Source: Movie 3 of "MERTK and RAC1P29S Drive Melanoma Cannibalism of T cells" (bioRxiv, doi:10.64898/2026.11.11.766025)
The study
The authors culture human melanoma cell lines with Jurkat T cells (a human leukaemia T cell line), living or dead, and ask whether melanoma cells take them up and whether RAC1, a regulator of actin, matters. They compare the patient-derived line IGR1, which carries the activating mutation RAC1 P29S, with a line reverted to normal RAC1.

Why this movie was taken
It shows the mutant line, IGR1-RAC1 P29S (label at top left), live with dead targets; a separate movie shows the reverted line. Melanoma cells are labelled with CellTrace-CFSE (green). Jurkat T cells, killed by heat, are labelled with CellTrace-Far Red (magenta). Both are overlaid on the brightfield image (grey). Single confocal slice, one image every 1.5 min; the printed clock starts right after the T cells were added and runs from 0 to 748.5 min. Scale bar 20 µm. The caption does not explain the white arrowhead.

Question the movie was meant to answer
How do the melanoma cells and their edges behave over time, and what happens between them and the dead T cells?

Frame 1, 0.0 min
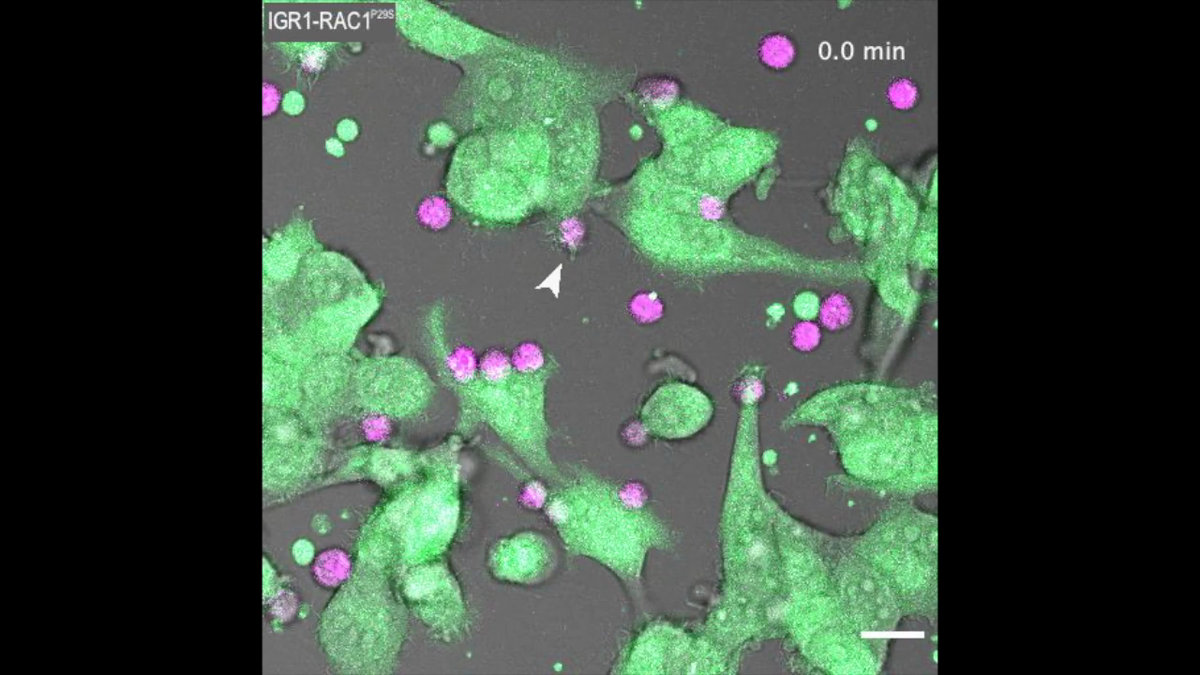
Adherent melanoma cells are sharing a dish with heat-killed Jurkat T cells, which cannot crawl or grip, so sustained, directed movement of a corpse during contact would probably be the melanoma cell's work. RAC1 normally switches on at the membrane and, through WAVE and Arp2/3, builds the branched actin that pushes out lamellipodia, ruffles and, in phagocytes, the cup around a particle. In other work, P29S makes RAC1 exchange nucleotide quickly, so more of it sits in the active, GTP-bound state. The experiment asks whether cells with this mutation probe, capture and internalise dead cells.

At the start, CFSE fills the melanoma cell bodies and reveals both broad, spread cells and elongated ones with long processes, many fringed with fine, filopodia-like projections. Several Far Red-labelled corpses, roughly 10 µm across, already touch them: three line one cell's edge, another sits at the tip of a long process, and the arrowhead marks one at a spiky margin. Others lie free. Contact is thus established early, but uptake is not: even the corpse overlapping a cell body could be lying on or indenting it, which one optical slice cannot settle. The small CFSE-positive spheres are probably melanoma fragments or blebs, though dye-stained debris is possible.

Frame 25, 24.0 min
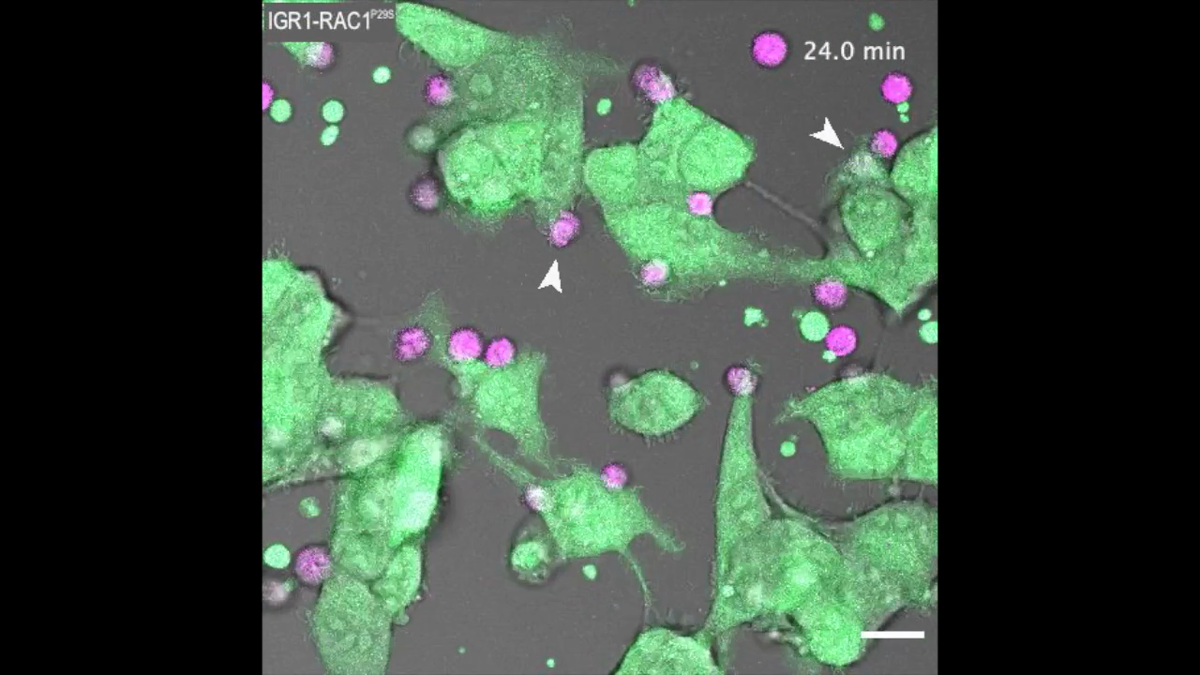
The melanoma cells are moving from touching corpses to capturing them. One loose corpse below the large central cell is still free at 7.5 min, but by 12 min it has been brought about 10 µm to the cell's edge, and Far Red and CFSE then overlap there. A dead cell cannot do this, and nearby free corpses barely move, so filopodia probably caught it and reeled it in by actin retrograde flow, although a chance drift cannot be excluded.

The new arrowhead marks a faster change: a corpse meets a melanoma margin at 12–15 min, and by 24 min it is a pale patch within a ruffled, CFSE-positive fringe. That fits a cup or ruffle closing over it, probably RAC1-driven, but the corpse could also be leaving the focal plane. Another corpse has become similarly pale as neighbouring cells closed the gap around it.

The originally marked corpse stays at its spiky margin, so attachment alone does not lead promptly to engulfment.

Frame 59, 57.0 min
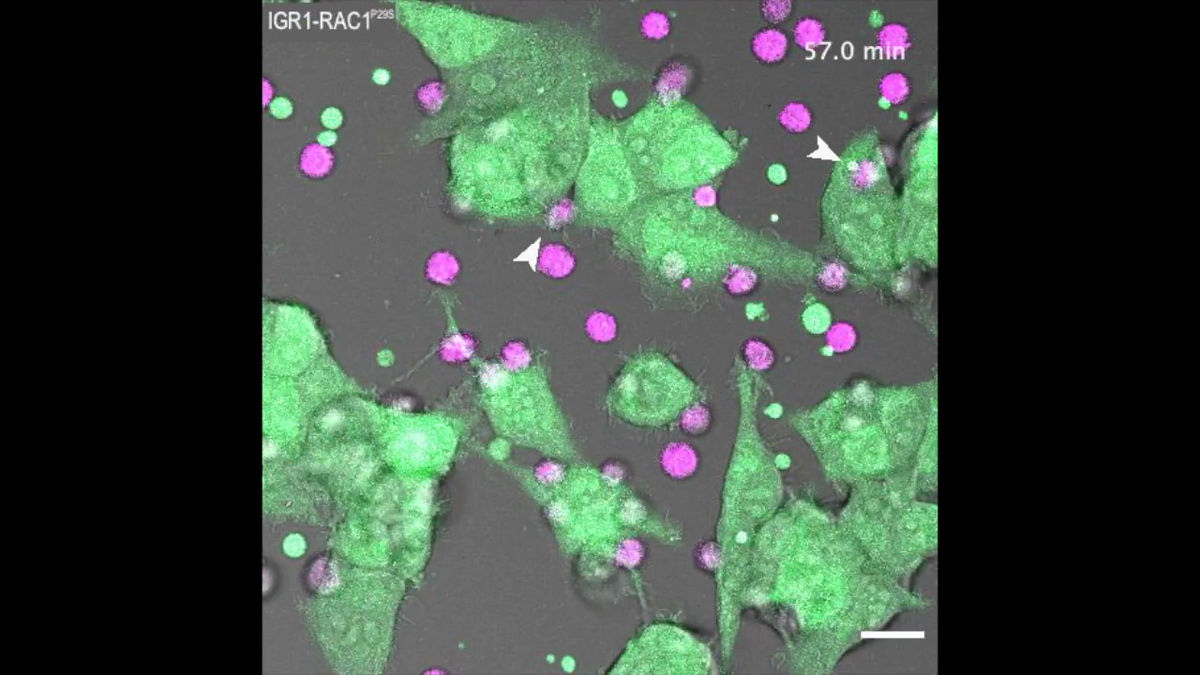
The melanoma cells are now drawing several captured corpses over or into their bodies, at very different speeds. At the upper-right arrowhead, the ruffled margin smooths into a dome; a pale body reappears inside the CFSE outline at about 54 min and is strongly Far Red-positive by 57 min. The neighbouring corpse still lies outside, between the two cells, so this is probably the marked corpse that paled earlier, first wrapped and then shifted back into the slice. The central spread cell covers its first captured corpse by 36 min and pushes a thin, ruffled veil roughly 10 µm beyond it, probably a RAC1-driven lamellipodium. The originally marked corpse, by contrast, needed half an hour to be partly covered.

The cell bordered by three corpses covers the middle one by 48 min. Its fan-like protrusion narrows into a process, and by 57 min the outer corpse has been brought against it, probably by actomyosin pulling. A corpse that arrived on the adjacent cluster by 36 min is almost without Far Red by 57 min. Digestion is unlikely this fast; covering or displacement from the slice fits better. New free corpses are probably still settling.

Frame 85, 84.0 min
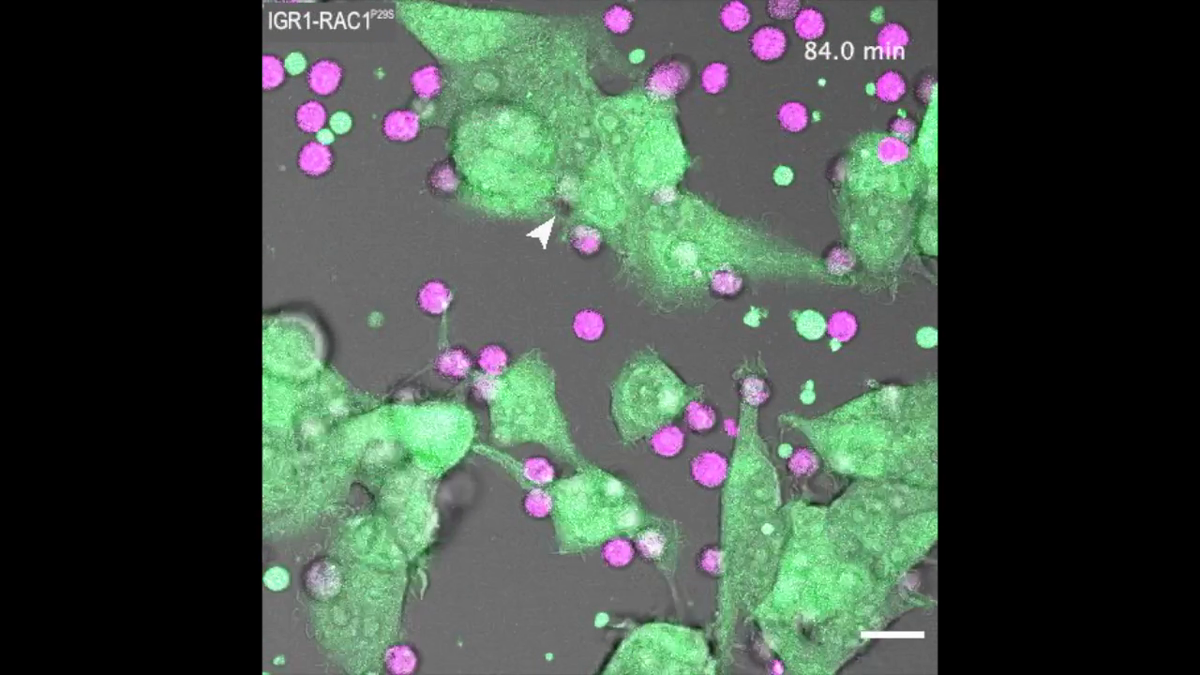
The melanoma cells keep pulling corpses in, but covering a corpse is now clearly reversible. Below the arrowhead, the neighbouring free corpse is brought about 13 µm to the margin between 57 and 61.5 min, then gains a CFSE-positive cap. Another stays almost still until 75 min, then moves about 10 µm toward the tip of a fan-like process by 84 min. A free corpse nearby shows no matching shift, so traction through retracting, actin-rich protrusions is likelier than drift. The elongated cell draws its tip corpse inward while its spiky fringe extends past it.

The originally marked corpse loses nearly all its Far Red in the cleft between cells, fitting further wrapping or displacement from the slice. The upper-right corpse stays bright and becomes angular within the CFSE outline, probably squeezed by its host or neighbours.

One correction: the covered middle corpse is partly exposed again, and another pale corpse re-emerges at the lower cell's margin. Earlier overlap there was not completed uptake.

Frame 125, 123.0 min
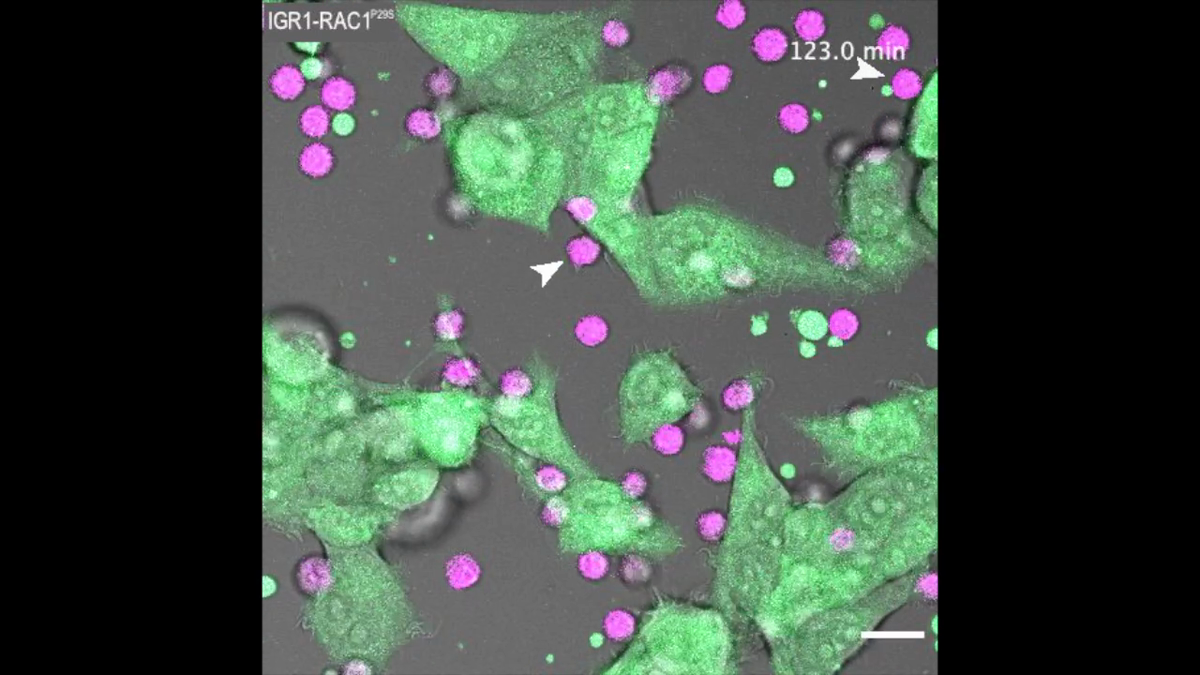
The melanoma cells are remodelling their contacts, so some corpses become more enclosed while others return to view. The originally marked corpse's cleft regains strong Far Red from 96 min; if this is the same corpse, its earlier fading was displacement from the slice or temporary covering, not digestion. The surrounding cells then draw back, widening the cleft. At upper right, the enclosed Far Red-positive corpse pales after 103.5 min and ends near the cell's upper edge, so internalisation there remains unproven.

Stronger wrapping candidates are the corpse on the central spread cell's lower margin, now pale within its CFSE outline, and a Far Red-positive body overlapping the lower-right cluster, though either could lie above its host.

Traction continues: a thin process, tipped by a CFSE-positive tuft, brings its corpse about 6 µm inward after 115.5 min. Nearby, a cell withdraws its long tail by 123 min, probably through adhesion release and actomyosin contraction. Thus protrusion and retraction together reshape corpse contacts.

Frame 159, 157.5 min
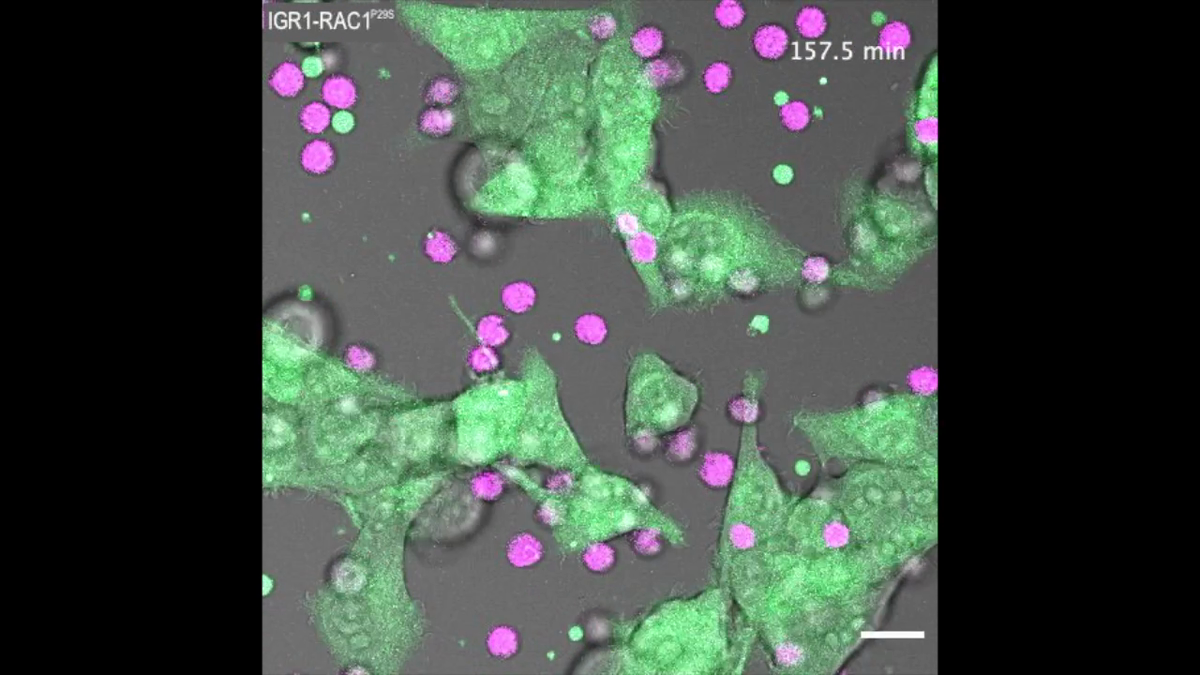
The melanoma cells now complete capture in minutes at three margins, giving the best candidates so far for true internalisation. At the central cell, the marked corpse is still outside at 129 min. By 135 min the cell has thrown a thin membrane loop around its outer side, and by 139.5 min the corpse has moved about 9 µm into the CFSE outline. This fits a phagocytic or macropinocytic-like cup, probably built by RAC1-driven branched actin, followed by retrograde pull.

The lower-right cell takes in its marked corpse between 129 and 135 min with a ruffled, spiky margin, and the far-right cell surrounds another from about 139.5 min. All three stay bright within the host's CFSE in the same slice, which favours enclosure over lying on top, though it does not prove the membrane has sealed. Retained Far Red gives no sign of digestion yet.

The small solitary cell keeps two corpses attached outside, so contact alone still does not trigger uptake.

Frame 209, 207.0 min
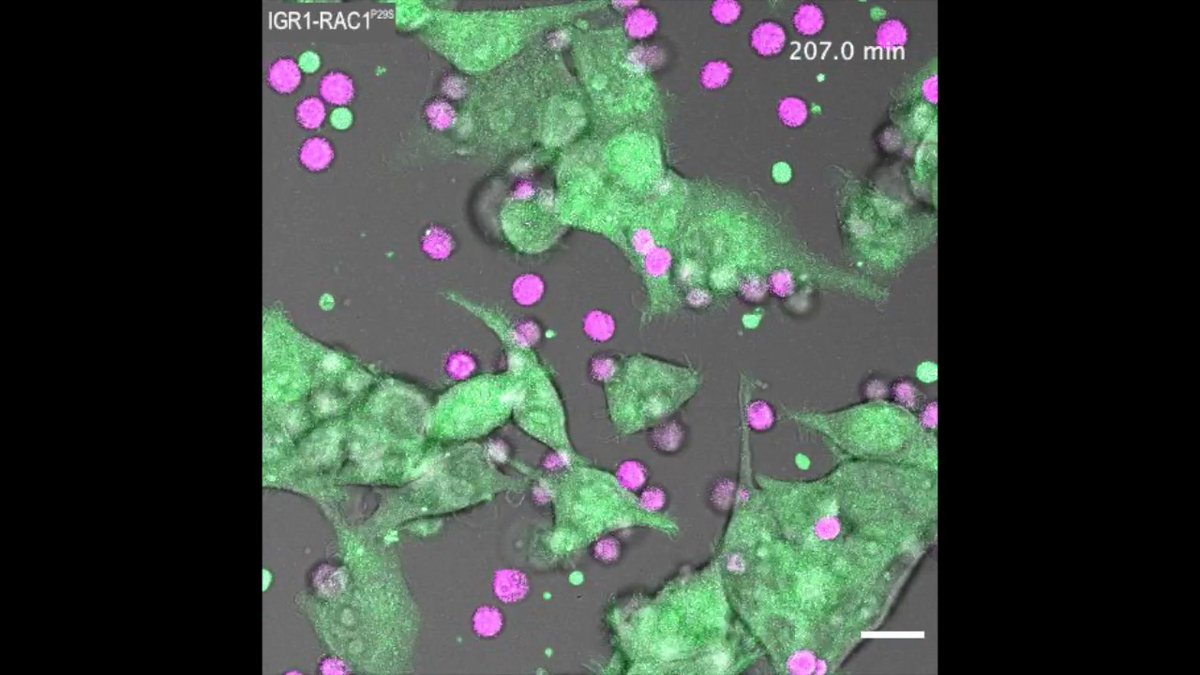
The melanoma cells now keep some corpses while carrying others along their surfaces, so capture, transport and engulfment look like separable steps. The best-enclosed pair, in the central cell, shifts about 6 µm along with its host and stays bright, strengthening the case for internalisation. In the lower-right cell, one of two enclosed corpses pales and narrows while the other stays bright. General bleaching is therefore unlikely; movement out of the slice explains it more simply than digestion.

The cell right of the central one extends its pointed process while a corpse travels about 11 µm back toward the body, probably coupled to retrograde actin flow. The solitary cell's left-hand corpse moves around its edge from base to upper corner, through surface flow or cell turning, yet remains outside.

The lower-right cell's long protrusion thins to a thread, probably by contraction. Meanwhile a rounded, initially unfocused cell in the lower-left group flattens after 183 min, showing spreading; whether it had just divided is unclear.

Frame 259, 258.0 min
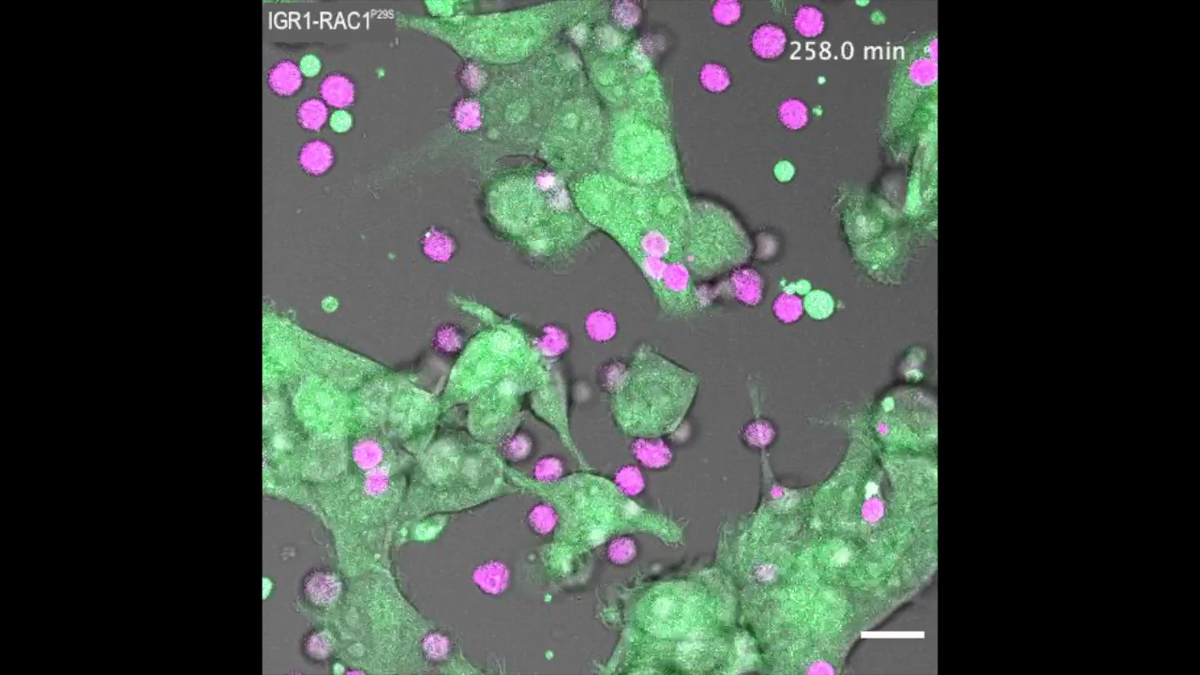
The melanoma cells are now taking up both whole corpses and smaller pieces, while a rounding cell reveals which corpses it never engulfed. At upper right, a corpse reaches the cell at 216 min, a ruffled margin appears by 223.5 min, and by 231 min the corpse lies within the CFSE outline, then brightens and stays there, fitting another quick, actin-driven cup. Below, a Far Red-positive fragment only a few micrometres wide rides a thin process about 17 µm to its cell, probably by retrograde flow plus retraction.

Two corpses brighten inside the lower-left cluster without crossing its visible margin; they may have entered from above or shifted into the slice. A third Far Red body similarly joins the central pair. The lower-right cell carries its bright corpse about 14 µm as it reshapes, favouring internalisation.

Between 231 and 240 min, the central cell's right neighbour withdraws its process and rounds up, through contractile detachment or mitotic rounding. Three pale bodies along its lower margin, one of them previously within its CFSE outline, are left hanging outside. They had been covered or overlain, not internalised. The corpse on the thin thread has been tethered there since the start, still without uptake.

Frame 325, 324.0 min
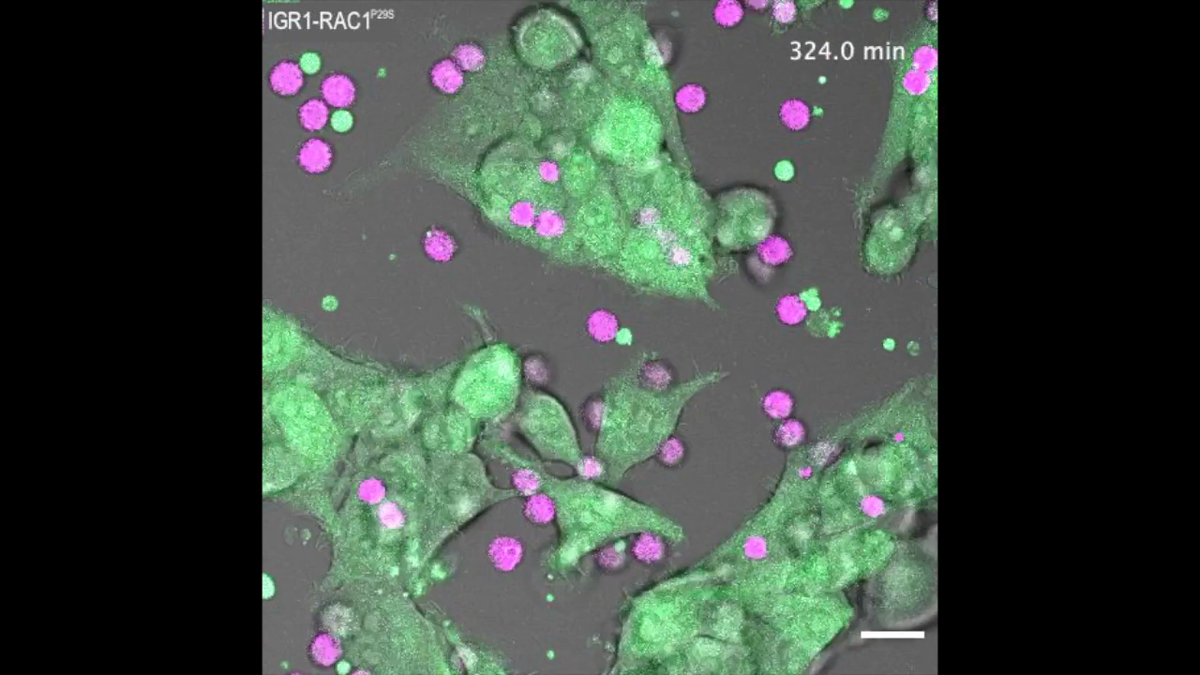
The melanoma cells now hold more corpses inside their groups, and the longest-held ones may be changing. In the upper group, the left-hand cell spreads and closes the gap to its neighbour by about 301 min; two Far Red-positive bodies lie within its CFSE outline from 279 min, and three by 324 min. Closing cell margins may enclose corpses without a classic cup, although they could sit between or beneath cells.

The neighbouring trio pales in turn, the upper bodies first and the lowest last, into smaller, irregular remnants. About three hours after the first capture, phagosomal breakdown is plausible. However, the faded corpse in the lower-right cell is bright again by 279 min, so slice movement remains a rival.

One lower-left cell rounds by 291–301 min, then elongates without visible division. The solitary cell extends a long process yet leaves its corpses outside. On the thin thread, only the part reaching past the corpse withdraws by 291 min; the base shortens to a stub that still ends at the corpse, which hardly moves. Tethering therefore outlasts retraction of the protrusion, and five hours of contact have not brought uptake.

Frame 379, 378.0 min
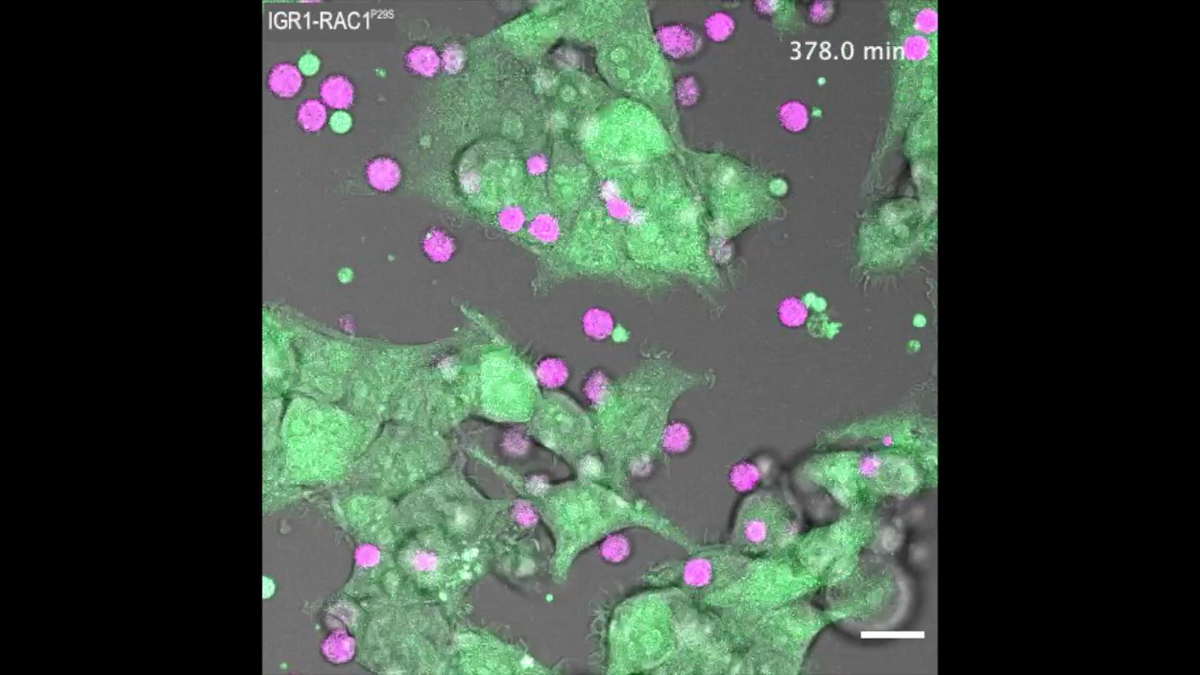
The melanoma cells redistribute cargo by retracting and exchanging contacts. A corpse held beside the small triangular cell's process moves about 15 µm between 360 and 367.5 min to the lower-right cluster's spiky margin (arrowhead), and by 372–378 min CFSE rings almost all of it. This looks like a handover followed by wrapping within about 10 min, probably because the cluster's filopodia or ruffle won the tug-of-war; a sealed phagosome is not shown.

At upper left, a free corpse jumps about 16 µm toward the cell's thin process by 351 min while its neighbours stay put, again favouring traction. At lower right, the broad margin collapses from 360 min, sweeping two outside corpses inward, while a bright enclosed corpse stays within the newly rounded body, fitting actomyosin contraction.

The rounded cell beside the upper group spreads again without visible division, favouring temporary detachment over mitosis. One correction: strong Far Red returns by 342 min among the fading central remnants, so their paling cannot simply be read as breakdown, although the pieces still look irregular.

